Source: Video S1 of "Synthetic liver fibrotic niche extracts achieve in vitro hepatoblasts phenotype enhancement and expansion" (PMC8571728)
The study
The authors mix three human liver cell lines in type I collagen on a microwell chip, expose the cultures to combinations of pro-fibrotic factors to imitate injured or fibrotic liver, and prepare extracts from them as substrates for culturing stem-cell-derived hepatoblasts.

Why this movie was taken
It documents the early culture step, before extracts are made. The cells are HepaRG-mCherry (hepatocyte-like), LX-2-YFP (hepatic stellate) and LSEC-GFP (liver sinusoidal endothelial), mixed 2:2:1. In the chip protocol, 30,000 cells in 3 µl of collagen-containing suspension go into each 1 mm wide well, gel for about 40 min at 37°C, then receive medium; pre-culture lasts 5 days before factors are added. One field is shown, with orange, green and light blue signals; the paper does not say which display colour is which line. The caption calls the niche 'primed', but does not say whether factors were present. Microscope, frame interval, duration and scale are not given for this movie.

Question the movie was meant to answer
How do the three cell types and the culture as a whole behave over time after being placed together in collagen?

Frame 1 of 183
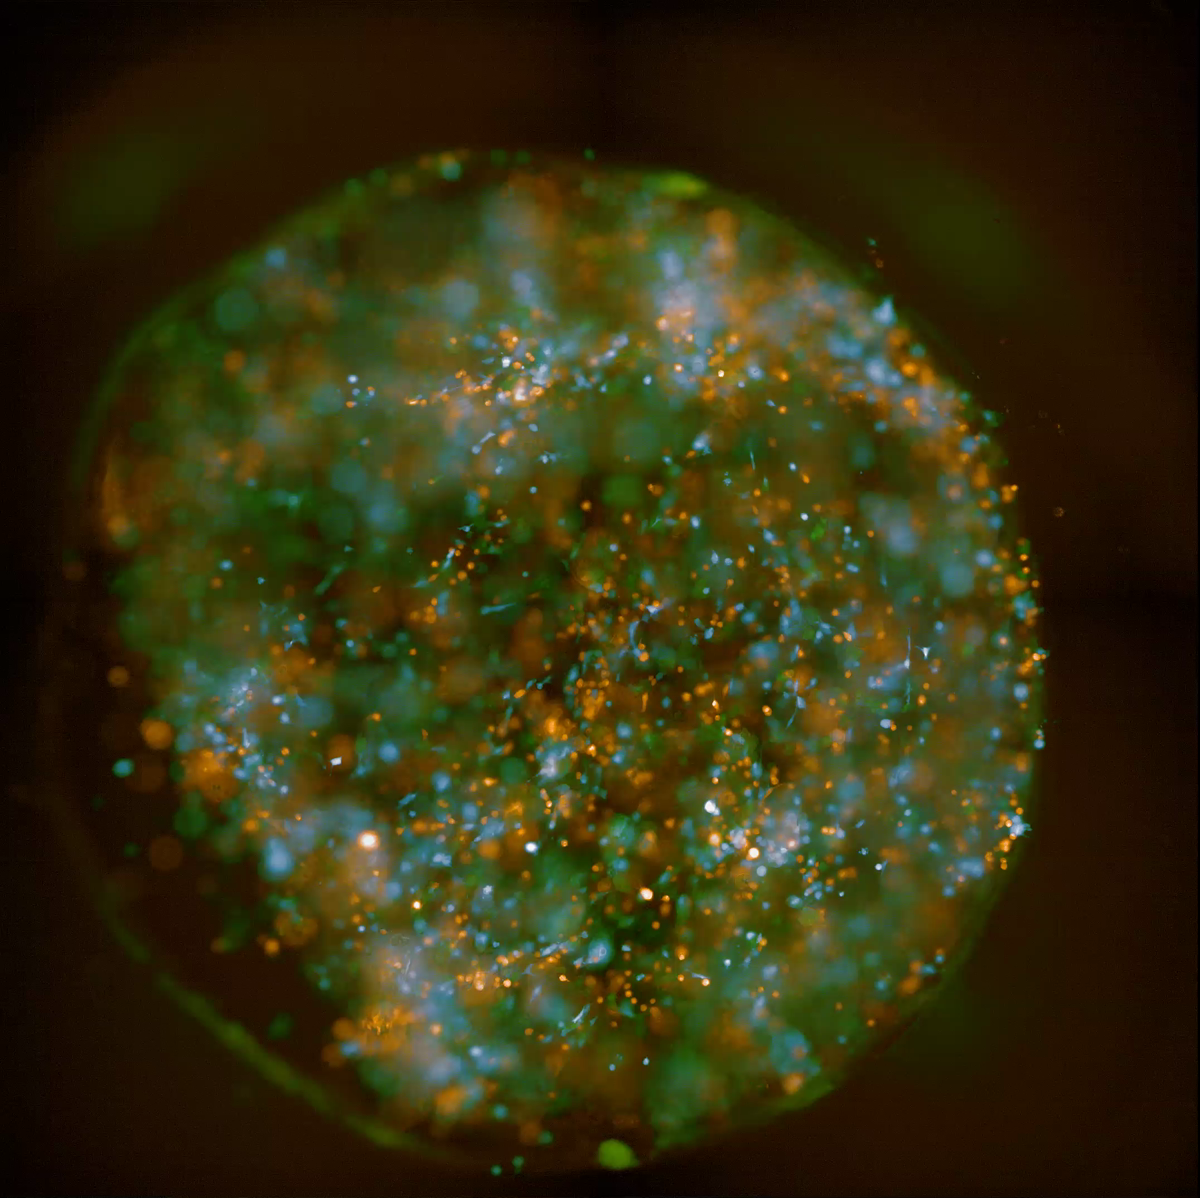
The culture is a minimal liver tissue: hepatocyte-like HepaRG, stellate LX-2 and sinusoidal endothelial LSEC cells suspended in type I collagen inside a microwell. In liver, stellate cells lie between hepatocytes and endothelium; on injury they become contractile, matrix-producing myofibroblasts. In collagen gels generally, such cells grip fibrils through integrins and pull with actomyosin, so a loosely held gel compacts and its cells are drawn together. The movie asks whether these three lines stay dispersed, sort, or reorganise the matrix collectively.

At present the cells are still mixed and scattered as singles and small, loose clusters across most of the well, with no continuous tissue. Sharp cells among blurred ones show that they occupy many depths of the gel. Most are rounded, as expected soon after embedding, but some are already spindle-shaped or carry thin processes, so adhesion and spreading on collagen have begun. The elongated cells come largely from one labelled population, probably stellate or endothelial, while another is mostly round, perhaps HepaRG; the labels cannot be assigned with certainty.

Cells reach the wall along much of the rim but leave a nearly empty crescent on one side. That could be early gel retraction or uneven filling, which one frame cannot separate.

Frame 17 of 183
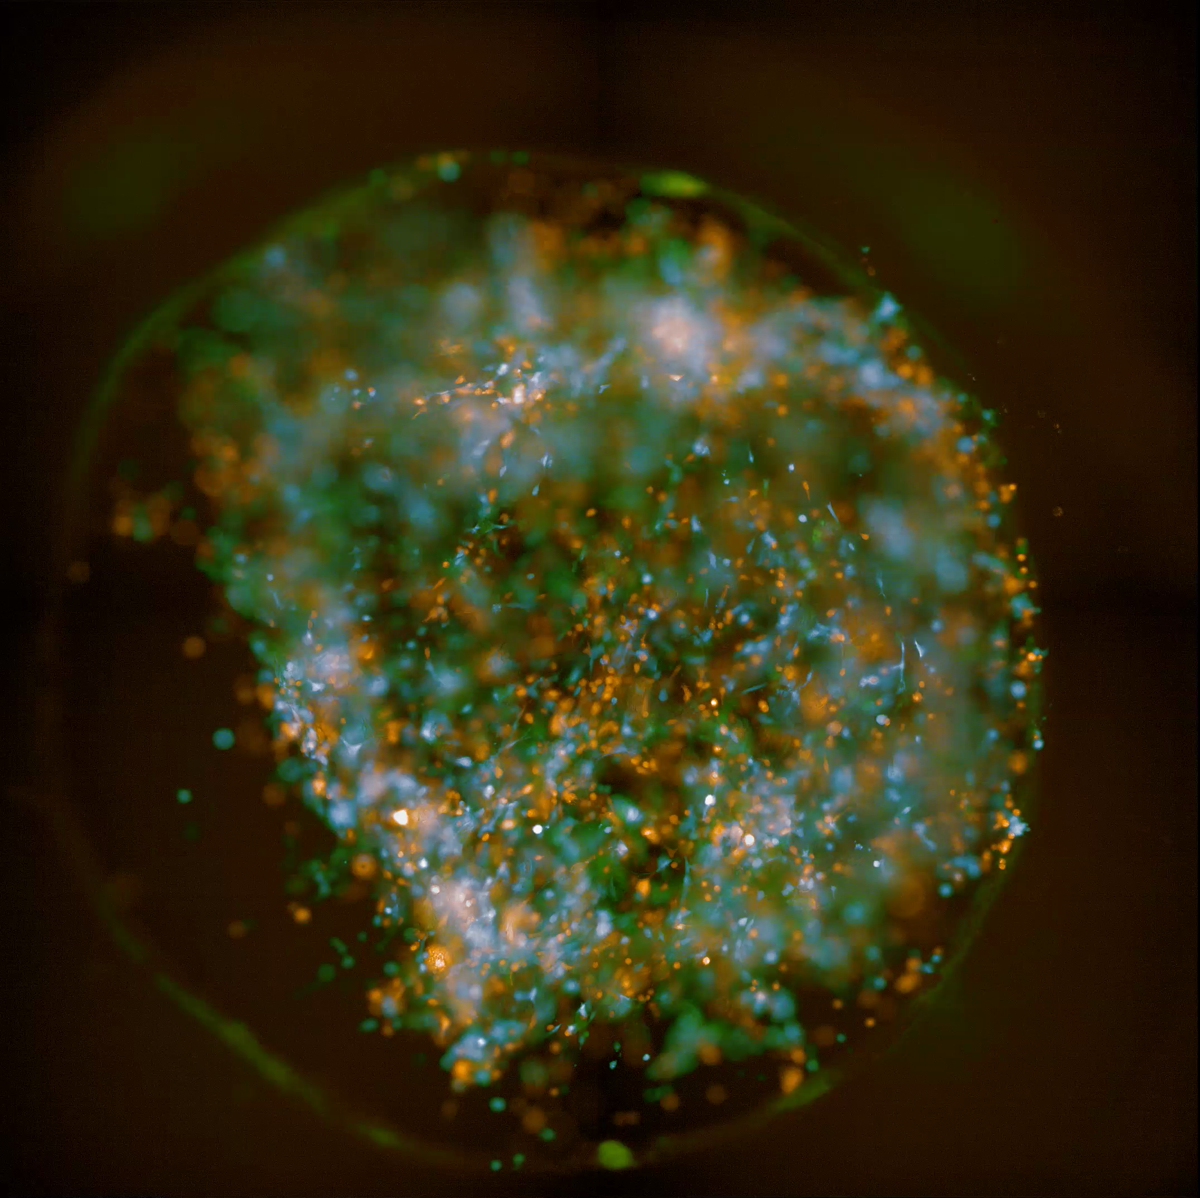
The culture is now contracting as one body, pulling its collagen off the wall. The empty crescent widens as the free border moves inward by roughly a tenth of the well's width, and new gaps open at two other parts of the rim, so early retraction now looks likelier than uneven filling alone.

Recognisable cells shift most near the free border and hardly at all in the interior, while those along the opposite wall stay put. This gradient fits a gel shortening toward a wall it still grips, rather than sliding whole. Rounded cells of different labels travel together, and isolated cells outside the dense border move in too, so most are probably carried by shared matrix rather than crawling. A few stay behind near the wall, apparently detached.

Spindle and branched cells persist and are probably supplying the actomyosin pull, with LX-2 the leading candidate. Crowding rises at the retreating border, but the lines remain mixed, without clear sorting.

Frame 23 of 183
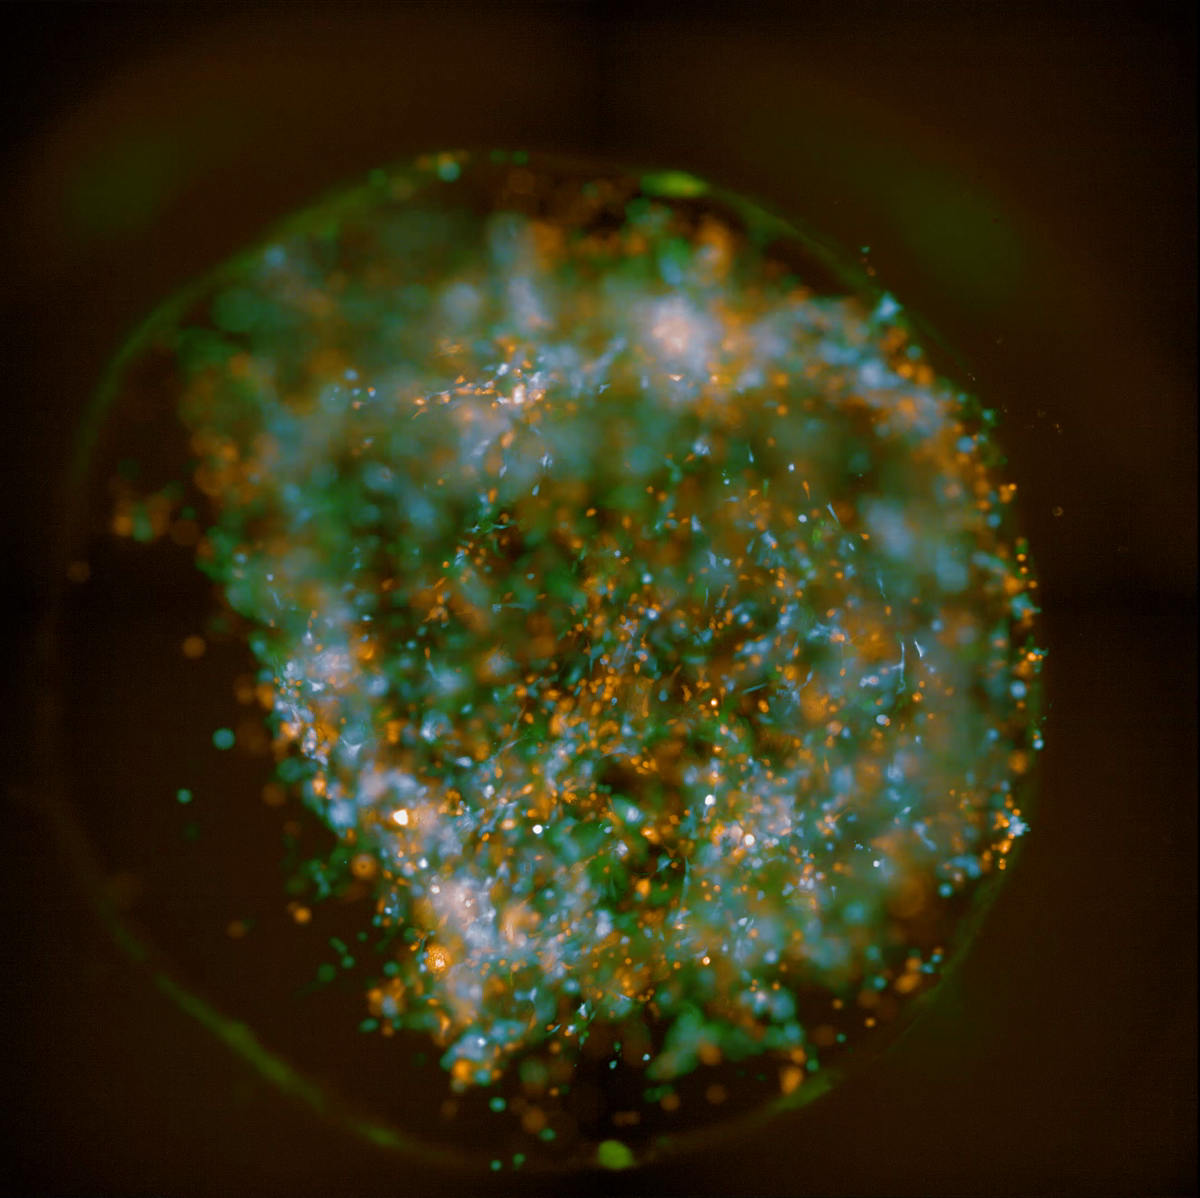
The culture did not visibly change over this interval. The free border, the gaps at the rim and the attached side all hold their positions, and even individual spindle cells and the loose cells left outside the gel keep the same place and outline.

That complete stillness is not a biological pause: the movie holds each recorded picture for eight frames, and this whole interval lies inside one hold. It therefore says nothing about whether the actomyosin pull on the collagen has stopped. Contraction can still be compared from one picture to the next, but the culture time between pictures is not given. The earlier reading stands: a mixed, unsorted gel partly withdrawn from the wall and still held on one side.

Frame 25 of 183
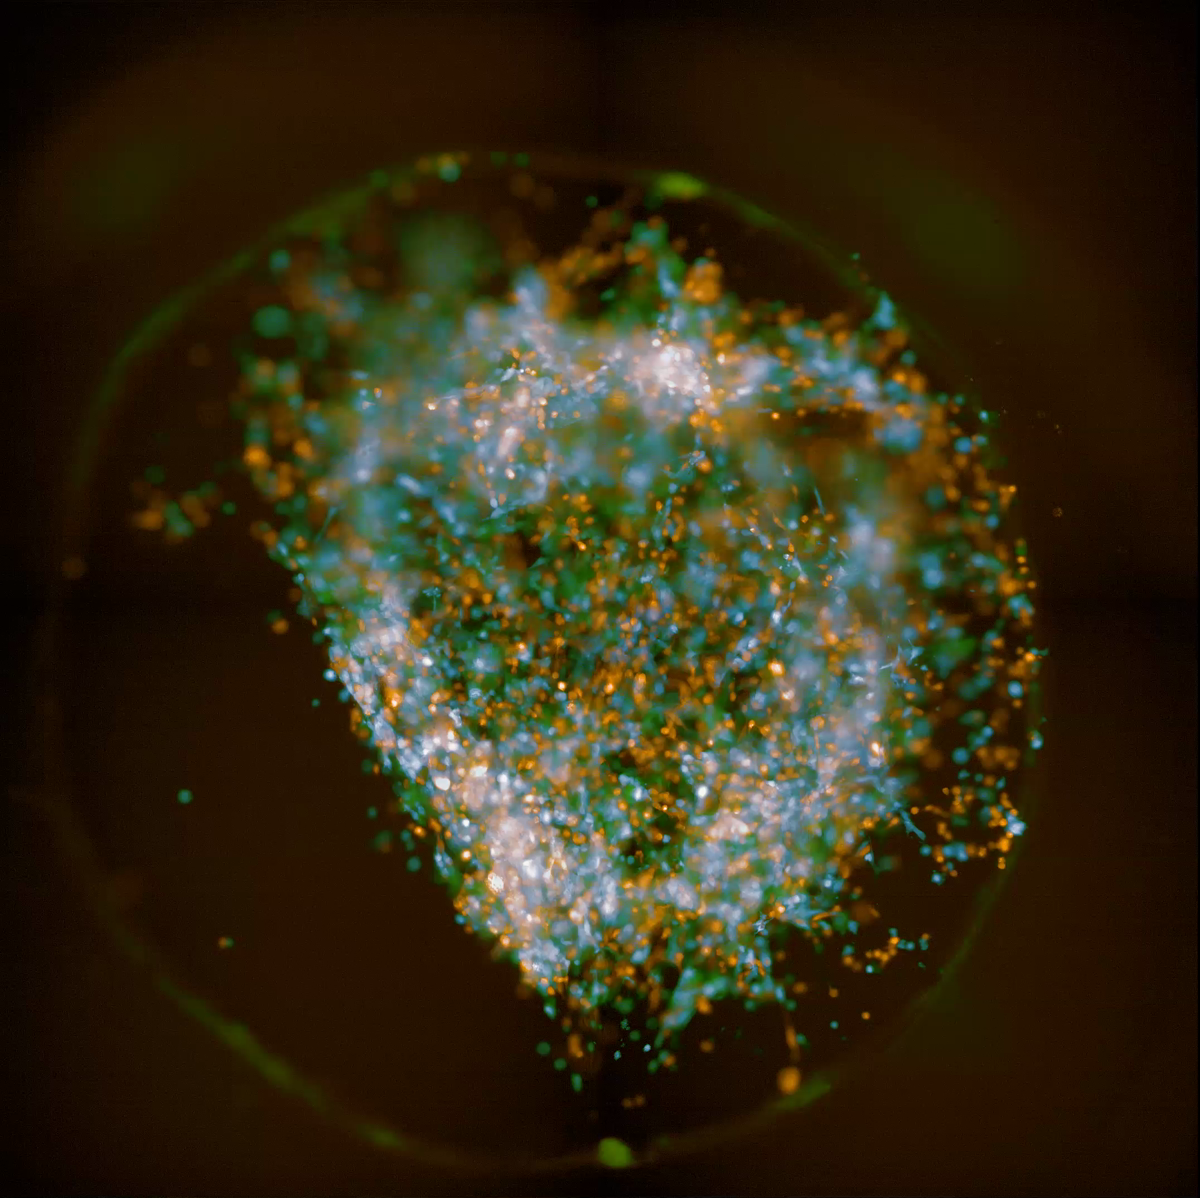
The culture has contracted strongly, and the collagen is now pulling away even from the wall that had held it. The main free border retreats by roughly another tenth of the well's width and becomes straighter and denser. It probably runs taut between the remaining anchors, as free edges do in other contracting microtissues. On the opposite side, a fringe of cells keeps its place at the wall while the dense body withdraws behind it, opening dark gaps crossed by thin cell strands. Probably the matrix there is stretching or tearing faster than its wall adhesions release.

Cells crowd into a thick band around the margin, with all three labels still mixed, so compaction is outpacing any sorting. One detached cell outside the gel barely moves, which again favours transport by shared matrix.

All of this falls between two consecutive pictures, and it is a larger change than in either earlier step. If pictures were taken at even intervals, contraction is speeding up, perhaps because lost wall grip lets more of the gel shorten. Interior cells have rearranged too, so the whole gel takes part rather than one edge recoiling.

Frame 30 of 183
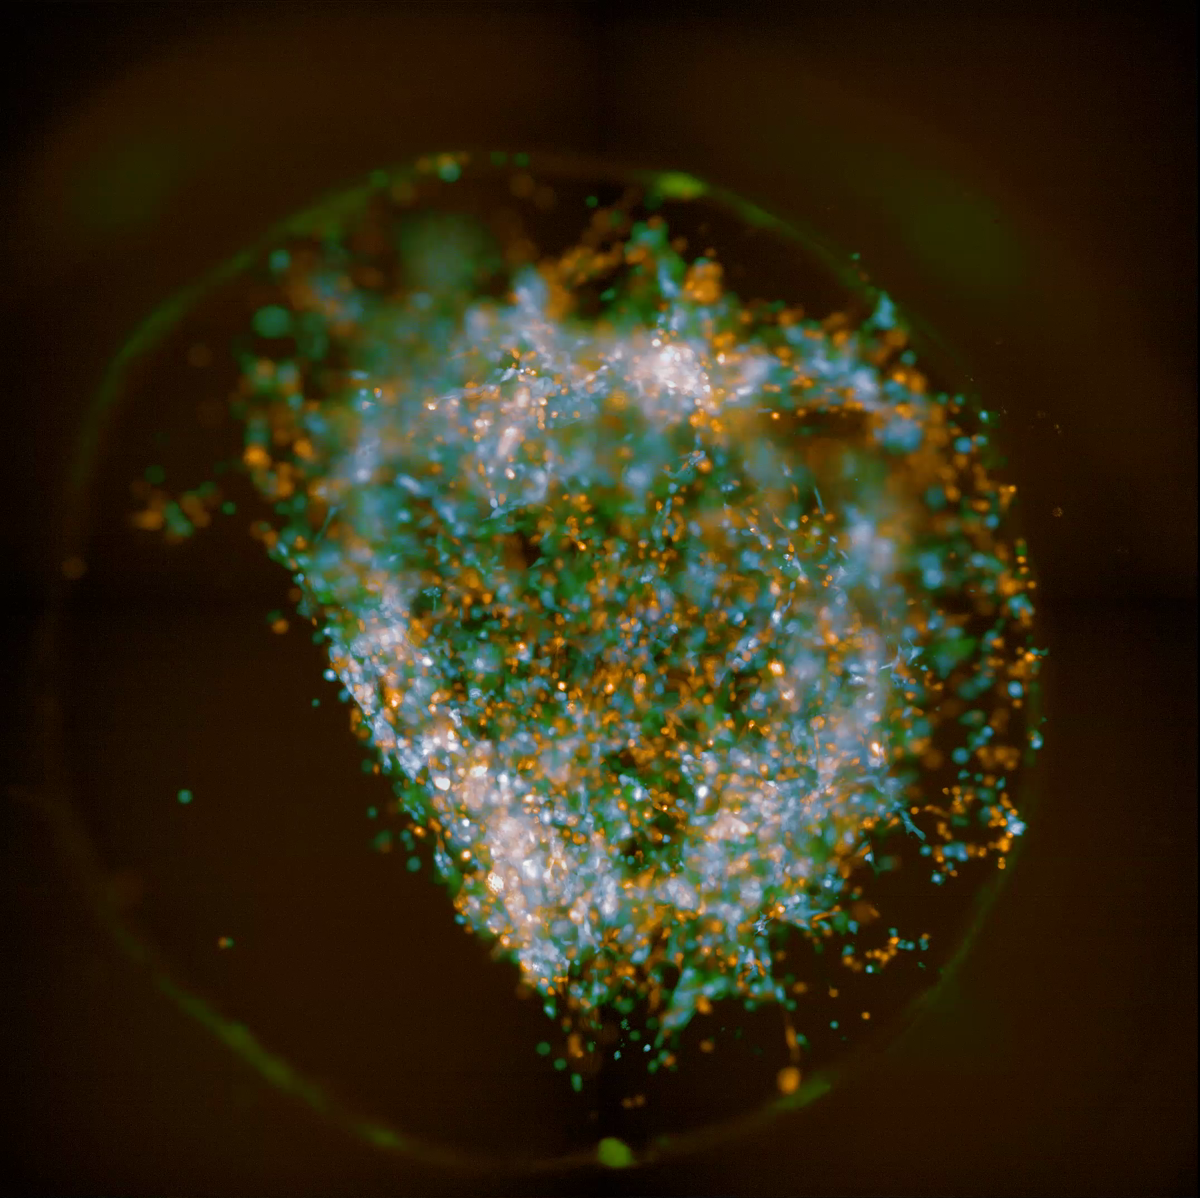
The culture shows no visible change over this interval. The taut free border, the fringe of cells left at the opposite wall, the thin strands bridging the gaps and even the stray cells outside the gel all keep their places and outlines.

A second complete standstill, straight after a large contraction, strengthens the view that each recorded time point is held for several frames. Living cells under tension would probably show some change in their processes, and the strained bridges would be expected to stretch, snap or pull cells along. The stillness therefore does not show that the wall adhesions have balanced the actomyosin pull, nor that the gel contracts in biological bursts. The culture remains a compacting, still mixed body, partly torn from its last wall anchorage, and whether those remaining strands hold or fail is still open.

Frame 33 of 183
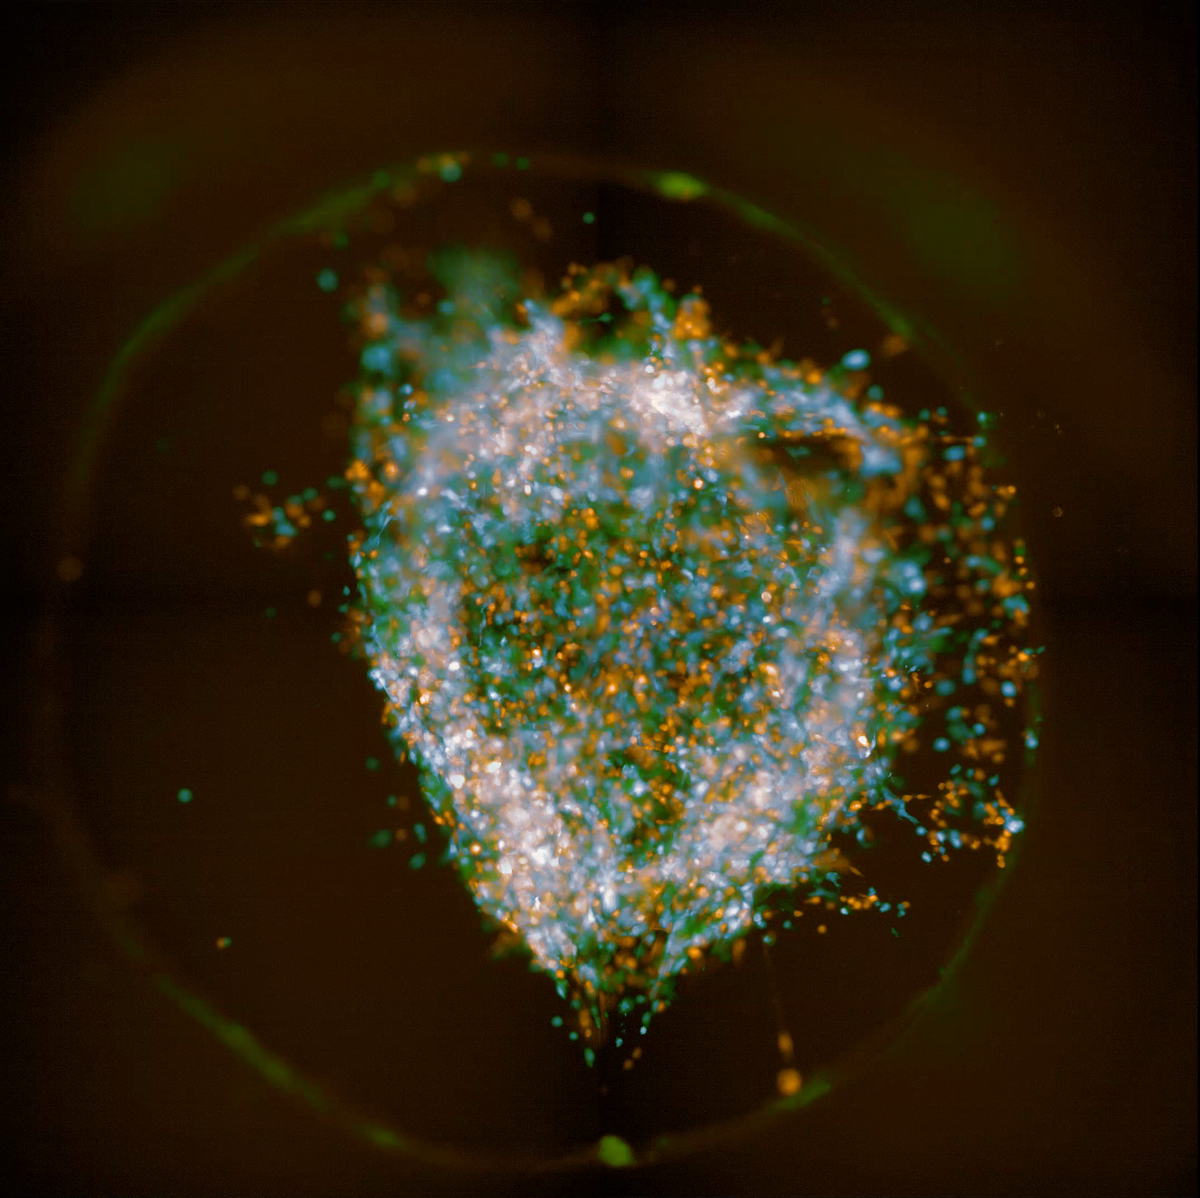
The culture is contracting again, and the question of its last anchors gets a split answer: some fail while others hold. At the upper shoulders the gel draws clear of the wall, and its border on the main free side moves in by up to about a tenth of the well's width. Near the lower tip the border barely shifts, so the body is pulled toward its remaining attachments. The fringe on the opposite wall stays put, and one cell cluster at the lower wall keeps its place while a thin strand to the retreating gel draws out, probably stretched collagen or cell processes.

A small cluster outside the free border travels inward about as far as the nearby gel, whereas two stray cells farther out do not move. Sparse, unseen collagen probably tethers the cluster, again favouring passive transport over crawling.

The compacted margin is becoming a nearly continuous dense band around a looser centre, with its three labels still intermingled. Tension may concentrate there, though greater thickness could also brighten it.

